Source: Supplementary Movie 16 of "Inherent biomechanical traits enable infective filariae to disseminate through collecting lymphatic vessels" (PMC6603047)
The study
The authors image infective larvae of the rodent parasite Litomosoides sigmodontis, a filarial nematode, in mouse skin and ask what governs their spread from the skin. For comparison they put nematodes isolated from soil (free-living and plant-parasitic, not adapted to vertebrates) into the same tissue.

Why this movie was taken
It belongs to the soil nematode comparison. Live nematodes of mixed kinds and sizes were labelled with the red dye TRITC, and 30-50 were injected into the dorsal skin at the tip of the ear of an anaesthetised mouse (BALB/c females were used for intravital imaging). They were filmed through intact skin with a fluorescence stereomicroscope, without surgery or vessel staining, so vessels are not marked. Red is TRITC fluorescence; the kind of nematode in view is not stated. Single panel. The printed clock runs from 0 to about 4 min 21 s over 136 frames, about 1.9 s apart if evenly spaced. Scale bar 100 µm.

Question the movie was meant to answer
How does a soil-derived nematode behave in the dermis, in its body movements, position and direction over time?

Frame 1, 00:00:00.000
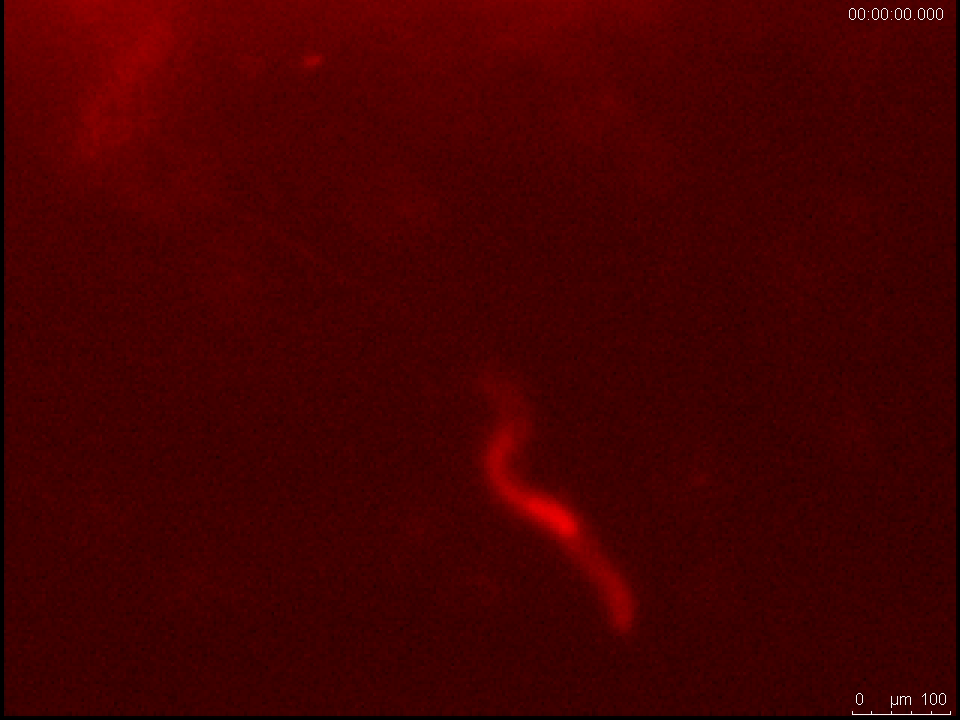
A soil nematode lies in the dermis of a mouse ear, a mesh of collagen fibres, matrix gel, cells and unmarked vessels that it never evolved to cross. A nematode moves with dorsal and ventral bands of longitudinal muscle working against a pressurised body cavity and an elastic cuticle. Motor neurons make the two bands contract alternately, so bends travel along the body, and the animal advances only if its flanks can push against something firm enough without being trapped by it. Skin-invading larvae are generally thought to add secreted enzymes and host-cue sensing to this motor. The experiment asks how far a worm without such adaptation to vertebrates gets.

At the start the worm, roughly 0.3 mm along its curve, holds a shallow S with opposite bends, the posture of an undulating nematode, though one frame cannot show whether it is moving. TRITC labels the whole body but is strongest in a short mid-body stretch, perhaps dye held in the gut, or simply the part best in focus. The fainter, blurred upper end probably dips deeper into the tissue. Neither end can yet be called the head. The diffuse signal far from the worm may be dye left from the injection.

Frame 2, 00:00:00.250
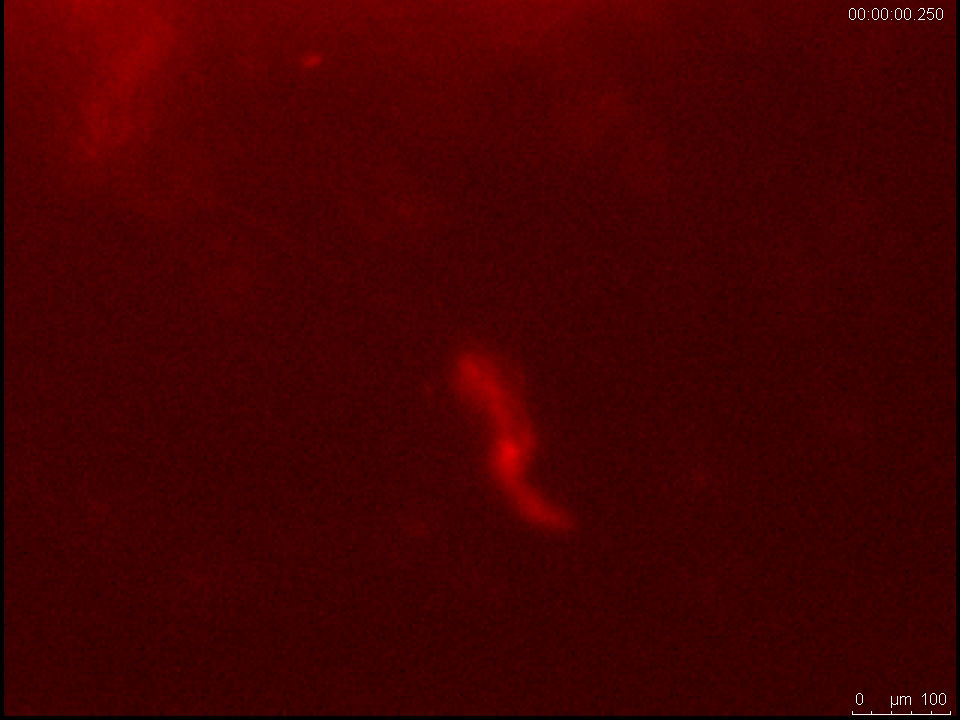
The worm is alive and bends its body hard, but one step cannot show whether it is travelling. The surrounding dye marks stay put, so this is not skin drift. The lower end has withdrawn about 120 µm in 0.25 s by the clock and now lies about where the mid-body was, while the upper end gains only about 35 µm. Two things could produce this. The worm may have slid along its own track, as an undulating nematode does when its surroundings resist sideways slip and give its flanks purchase. Or the lower end may simply have been drawn in by a bending stroke.

The second is likelier, because the visible body shortens by roughly a third. A cuticle-bound body cannot shrink that much so fast, so part of the worm probably bends or tilts through the depth of the tissue, and that alone would bring the two ends closer together. The brightest patch moves toward the upper end too but changes shape, so dye and focus remain inseparable. Nothing yet identifies the head, since nematodes also reverse.

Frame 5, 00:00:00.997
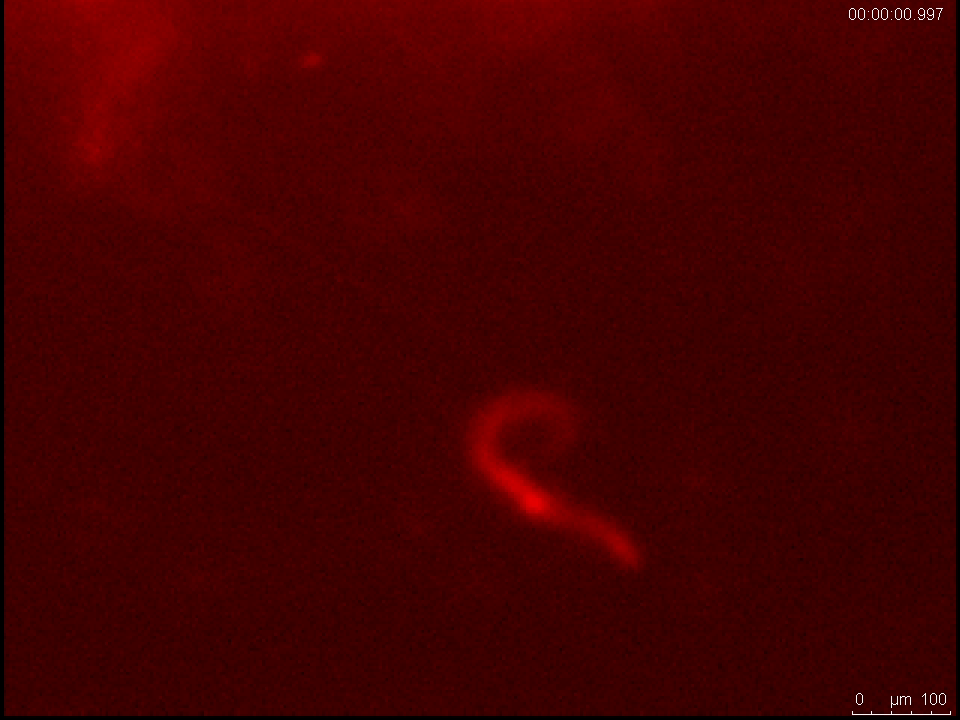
The nematode is thrashing on the spot rather than travelling. Over about three quarters of a second it opens into a hook, collapses into a compact, blurred form, then opens again with its upper half curled almost into a ring. Its lower end swings out, back and out again, regaining about 75 µm of the ground it had given up, while the mid-body shifts only some 55 µm. The lower end's quick withdrawal just before was therefore probably one phase of a bending stroke.

The visible body recovers to about 0.3 mm, so the shortening was mostly folding or tilting through depth. Strong contraction along one side of the upper half would produce the tight curl. Shape reversals every quarter second suggest a beat near 2 Hz, though this sampling could hide a faster one. *C. elegans* beats about that fast swimming in water and more slowly crawling on agar, so this worm may sit in loosened tissue or an injection fluid pocket that offers little purchase.

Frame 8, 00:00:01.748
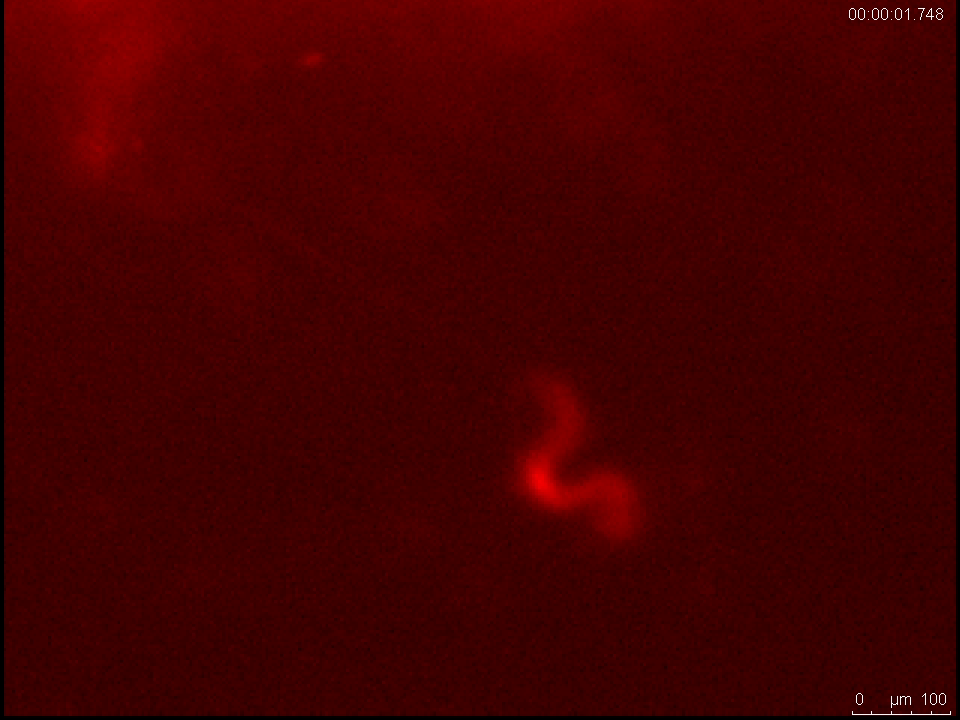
The nematode keeps bending hard but goes nowhere: the dye-bright mid-body stays within about 25 µm. For half a second the lower half remains fairly straight while the upper half unrolls from its ring, folds into a hairpin and opens. Within the next 0.25 s the whole worm becomes a zigzag, with its upper tip now curving the opposite way and a fresh bend near the lower end.

The main bend, previously in the upper half, now sits at the bright patch. If it is the same bend, it travelled toward the lower end, as expected when motor neurons hand contraction along the body, and would push the worm upper end first. Sparse sampling leaves this uncertain.

The earlier 2 Hz estimate no longer holds: similar hooks in successive frames mean either a pause or a beat near the roughly 4 Hz sampling rate. The bright patch keeps its place on the body through these changes, favouring locally retained dye over focus alone. Bending without progress still suggests poor grip, though snagging is possible.

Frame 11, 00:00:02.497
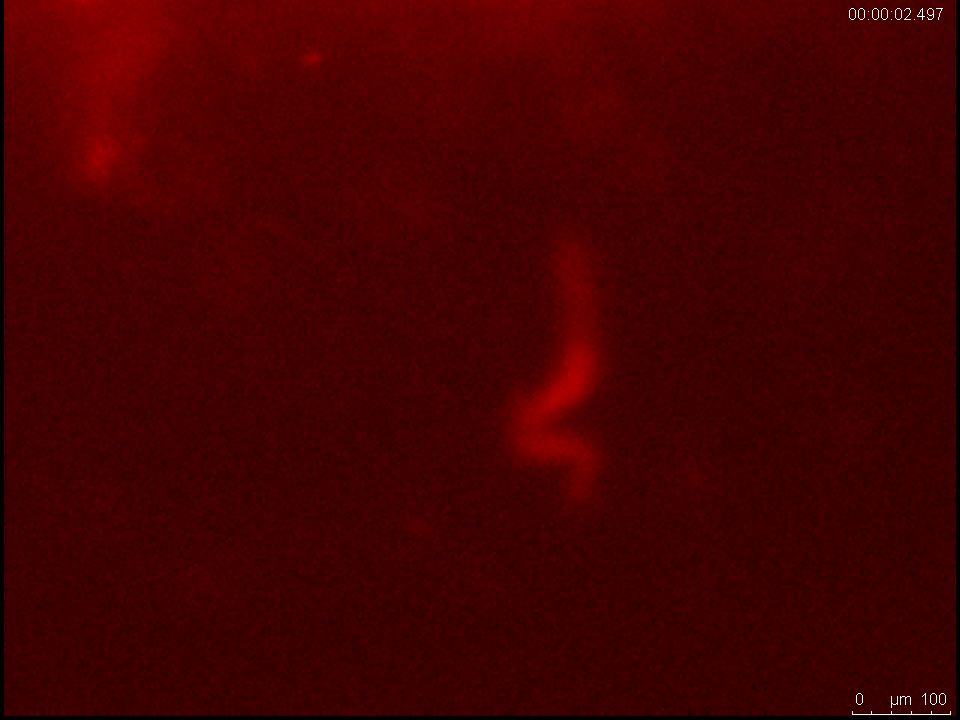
The nematode now makes net headway, upper end first, so its beating is no longer entirely futile. Within three quarters of a second the dye-bright mid-body advances about 100 µm, roughly a third of a body length, though in surges: forward about 70 µm as the zigzag straightens, back about 40, then forward 70 again. The lower end barely moves until the last surge, so the first gain is largely unfolding; the last carries the whole body along.

In that last step the main bend shifts from just behind the bright patch to farther toward the lower end, while an opposite bend forms at the patch. This supports a contraction wave running backward and pushing the worm forward, though the near-straight posture earlier breaks continuity with the previous bend. The bend itself also moves some 50 µm through the tissue, so the flanks probably slip. That argues against firm snagging. The patch dims at the end, so depth or focus contributes to its brightness after all.

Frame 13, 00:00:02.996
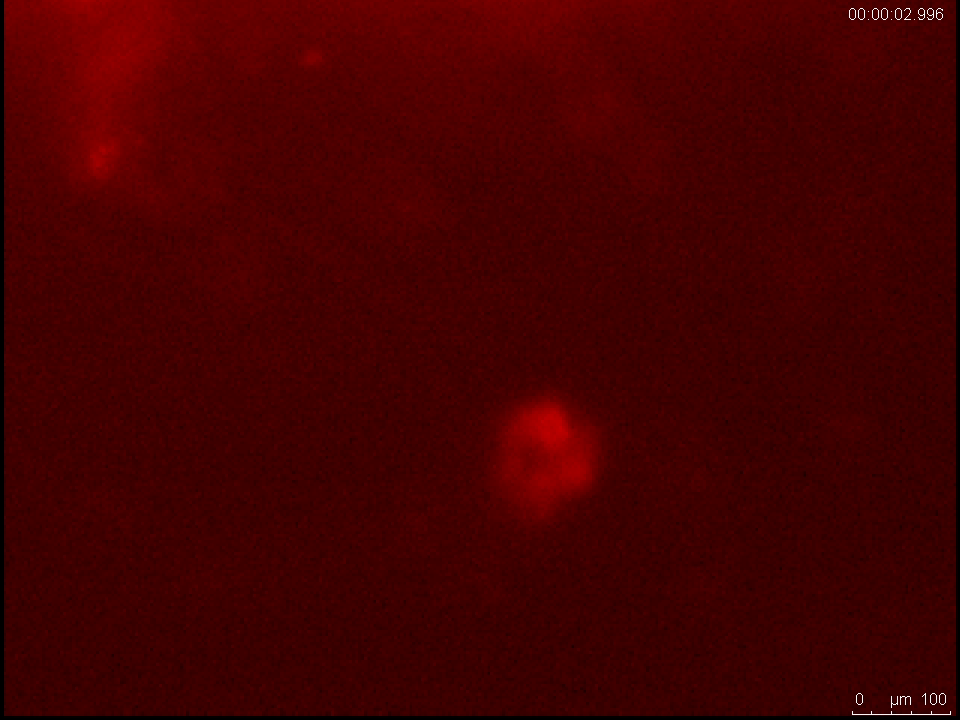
The nematode gives up its forward progress and rolls itself into a tight coil. It first appears almost straight, about 0.28 mm long, with its upper tip no farther forward. Either both muscle bands have evened out, or the worm has rolled so that its dorsoventral bends lie in depth; the bright lower end could then be a fold seen end-on. Within the next 0.25 s the whole body gathers into a ring roughly 100 µm across around a darker centre, which probably takes strong contraction along one side for most of its length.

The upper end draws back some 160 µm and the coil sits where the lower half lay, so the net headway in the last note was temporary. Folding so fast without visibly moving nearby dye marks favours a loose, probably fluid-filled pocket over a gripping matrix. *C. elegans* makes similar deep bends (omega turns) to reorient, but only the uncoiling can show whether this worm changes direction.

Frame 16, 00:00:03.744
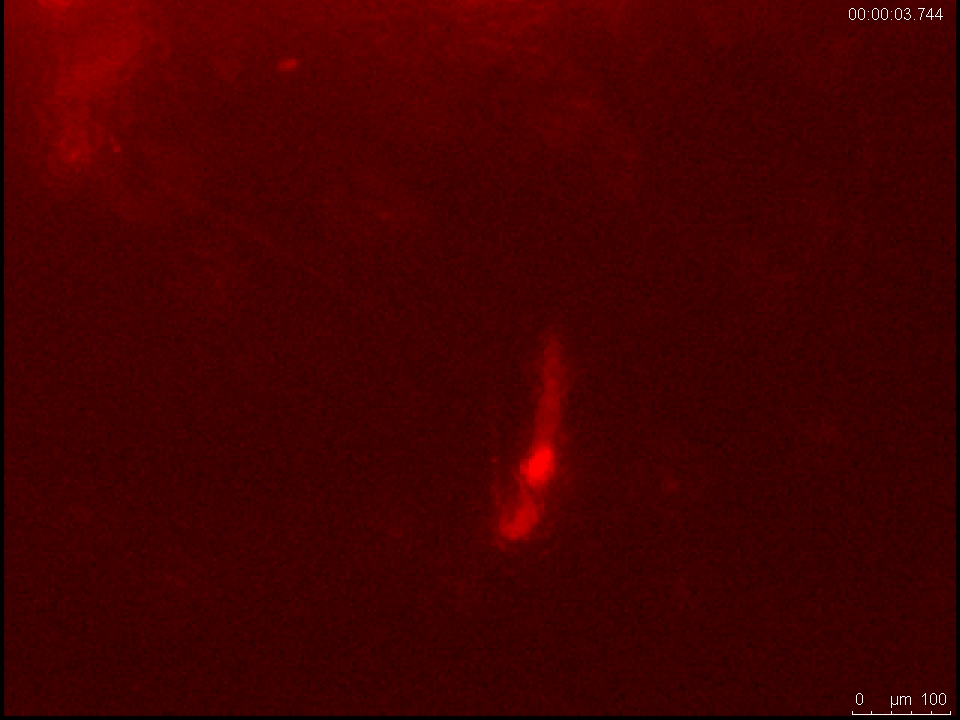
The nematode's coil did not turn it around: it springs open within 0.25 s, and its fainter upper half again points the way it did before. A coil that unrolls onto the same axis looks more like an extreme bending stroke than an omega turn.

The worm then stretches into a zigzag about 0.32 mm long, with two opposite bends in its lower half, before collapsing to about 0.21 mm. Its upper tip regains much of the lost ground, then draws back roughly 70 µm, so the cycle yields little net travel. The upper half stays fairly straight in all three postures while the lower half bends most, perhaps because the upper part is more confined, or because its bends lie in depth.

The bright patch nearly vanishes when the body is stretched out, so I overstated retained dye: overlapping folds or a segment seen end-on probably explain much of it. Focus and field shift in the last frame, making its brightness and small displacements unreliable.

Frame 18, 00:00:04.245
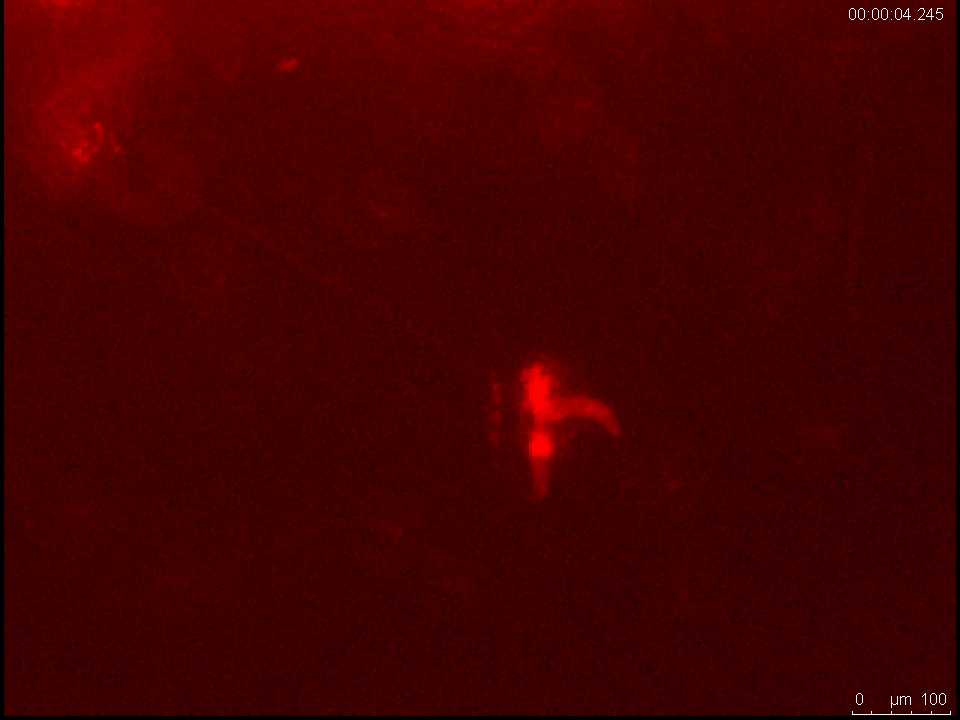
The nematode stays in place and folds its body over itself, with little travel to show for the effort. First its upper end curls back into a cane-like hook while the rest stays fairly straight, as expected if muscle on one side contracts strongly near that end. Within the next 0.25 s the lower end draws up about 65 µm and a curved arm projects sideways. A worm cannot branch, so body segments probably cross at different depths, although movement during one exposure or a second worm could look similar. The arm lies on the hook's side and is probably the upper end swinging outward, but the crossing prevents certain tracing.

If so, my suggestion that the upper half was more confined no longer holds. The bright patch disappears in the hook, then two patches appear in the folded posture, supporting overlap or end-on viewing over fixed dye. Such freedom to fold again suggests loose surroundings that give poor purchase.

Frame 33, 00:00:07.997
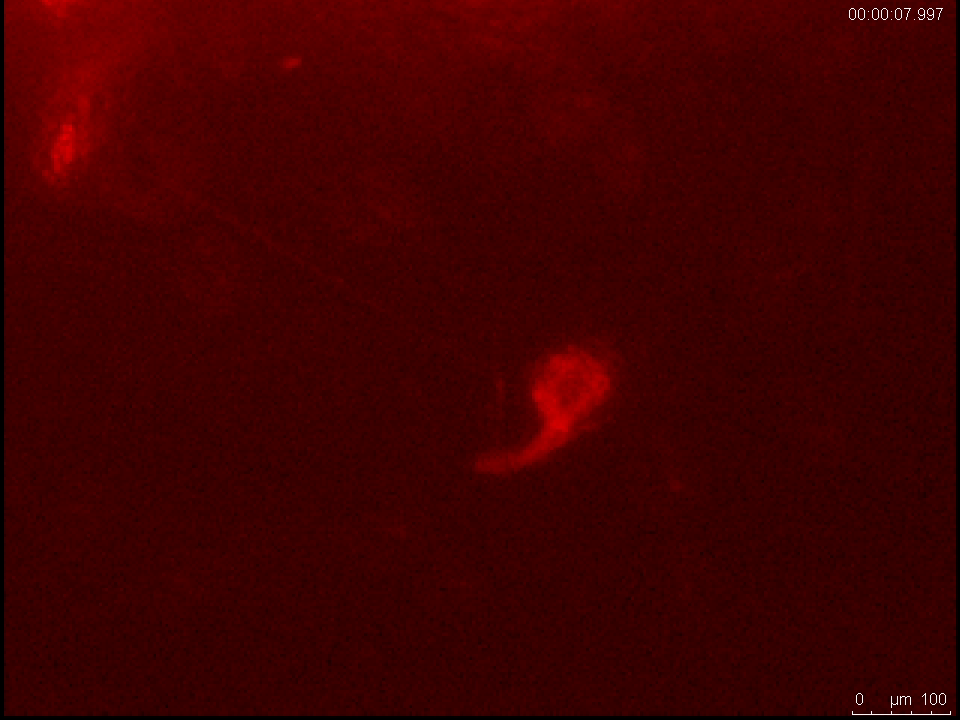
The nematode stops thrashing for about 2.5 s, holding a folded posture with two arms meeting at a bright bend. The distant dye patch keeps changing meanwhile, so the recording did not freeze; that patch may hold another moving worm rather than only leftover dye. A fully relaxed worm would tend to straighten under its body pressure and elastic cuticle, so muscle along one side is probably staying contracted, unless the tissue pins the fold. *C. elegans* also interrupts swimming with pauses, but a cause cannot be assigned here.

Movement then restarts in the lower arm, which curls into a hook while the bright bend stays put. Within another 0.5 s the body forms a loop about 80 µm across, with one free end extended the opposite way from the former side arm. Such quick release argues against firm wedging. The bright spot disperses as the fold opens, again favouring overlap over fixed dye. The worm has changed shape, not travelled.

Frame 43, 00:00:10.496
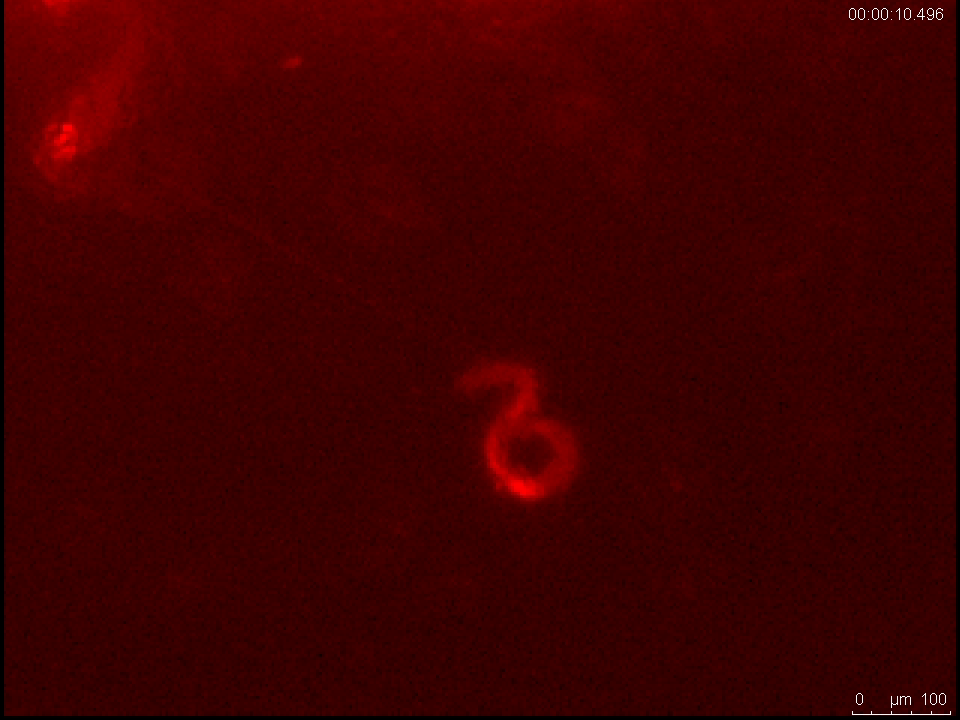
The nematode first holds still, then passes its tightest bend from one half of the body to the other, again without leaving its patch of dermis. Its upper loop barely changes for about 0.75 s, so muscle there probably stays contracted, as in the earlier pause. The free lower end then curls into a hook that persists while the loop flattens and opens into a side arm, giving a zigzag. Within the next 0.25 s the mid-body's opposite bend disappears and the whole worm forms one broad C; 0.25 s later the lower half is wound into a ring about 90 µm across, with the upper end free.

Shifting curvature along the body fits a travelling contraction wave, but the ring's winding direction is unclear, so it cannot be tied to one bend. The body's bulk moves only some 50 µm, mostly through recoiling. Such room to coil supports loose surroundings. The worm now works in bouts: between its holds it changes shape almost as fast as in the opening seconds. The ring's brightest stretch lies opposite its apparent crossing, so overlap cannot explain all bright spots, as I leaned toward earlier; focus or local dye remains possible.

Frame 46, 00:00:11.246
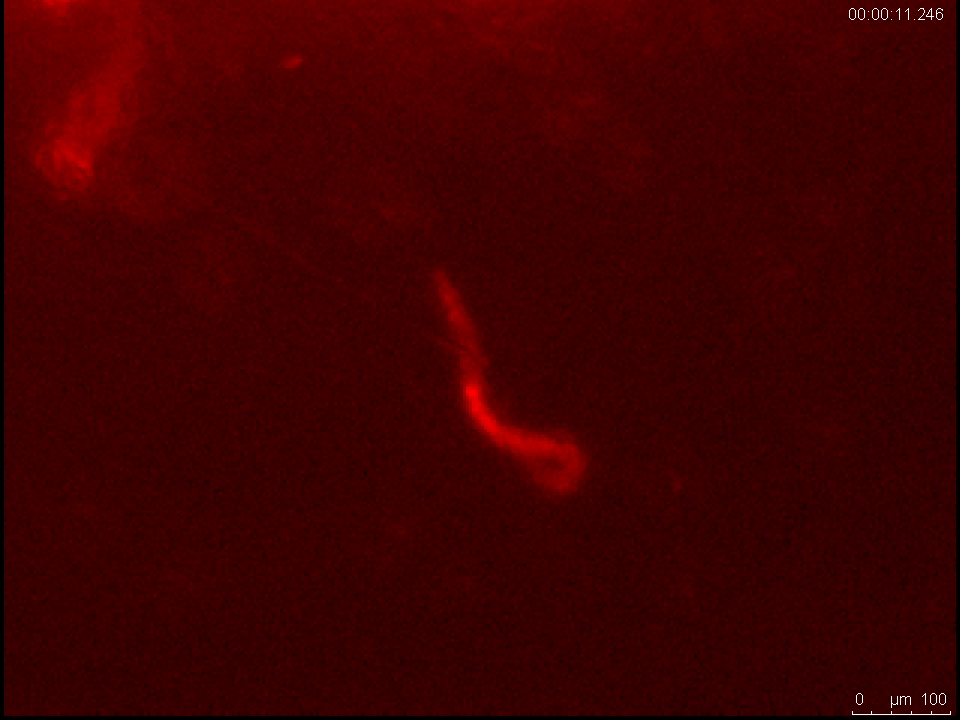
The nematode uncurls in two phases, extending its upper end while its lower end stays curled. The ring first persists while the free upper end swings to the opposite side within 0.25 s and then back, so the two halves appear to bend independently. The ring then flattens, and in the last 0.25 s most of the body opens out. The upper tip shoots roughly 100 µm outward while the far edge of the loop stays almost in place, so this is mainly unfolding, not travel.

Strong one-sided contraction in the lower half is probably being released, with the elastic cuticle and body pressure helping to straighten it, though opposing muscle could contribute. The remaining small hook may be the shrunken ring or a new bend to the other side; blur hides which.

The brightest stretch is now at an uncrossed mid-body bend, so overlap cannot explain it; dye, focus or tilt could. Whether the extended tip can hold its ground remains to be seen.

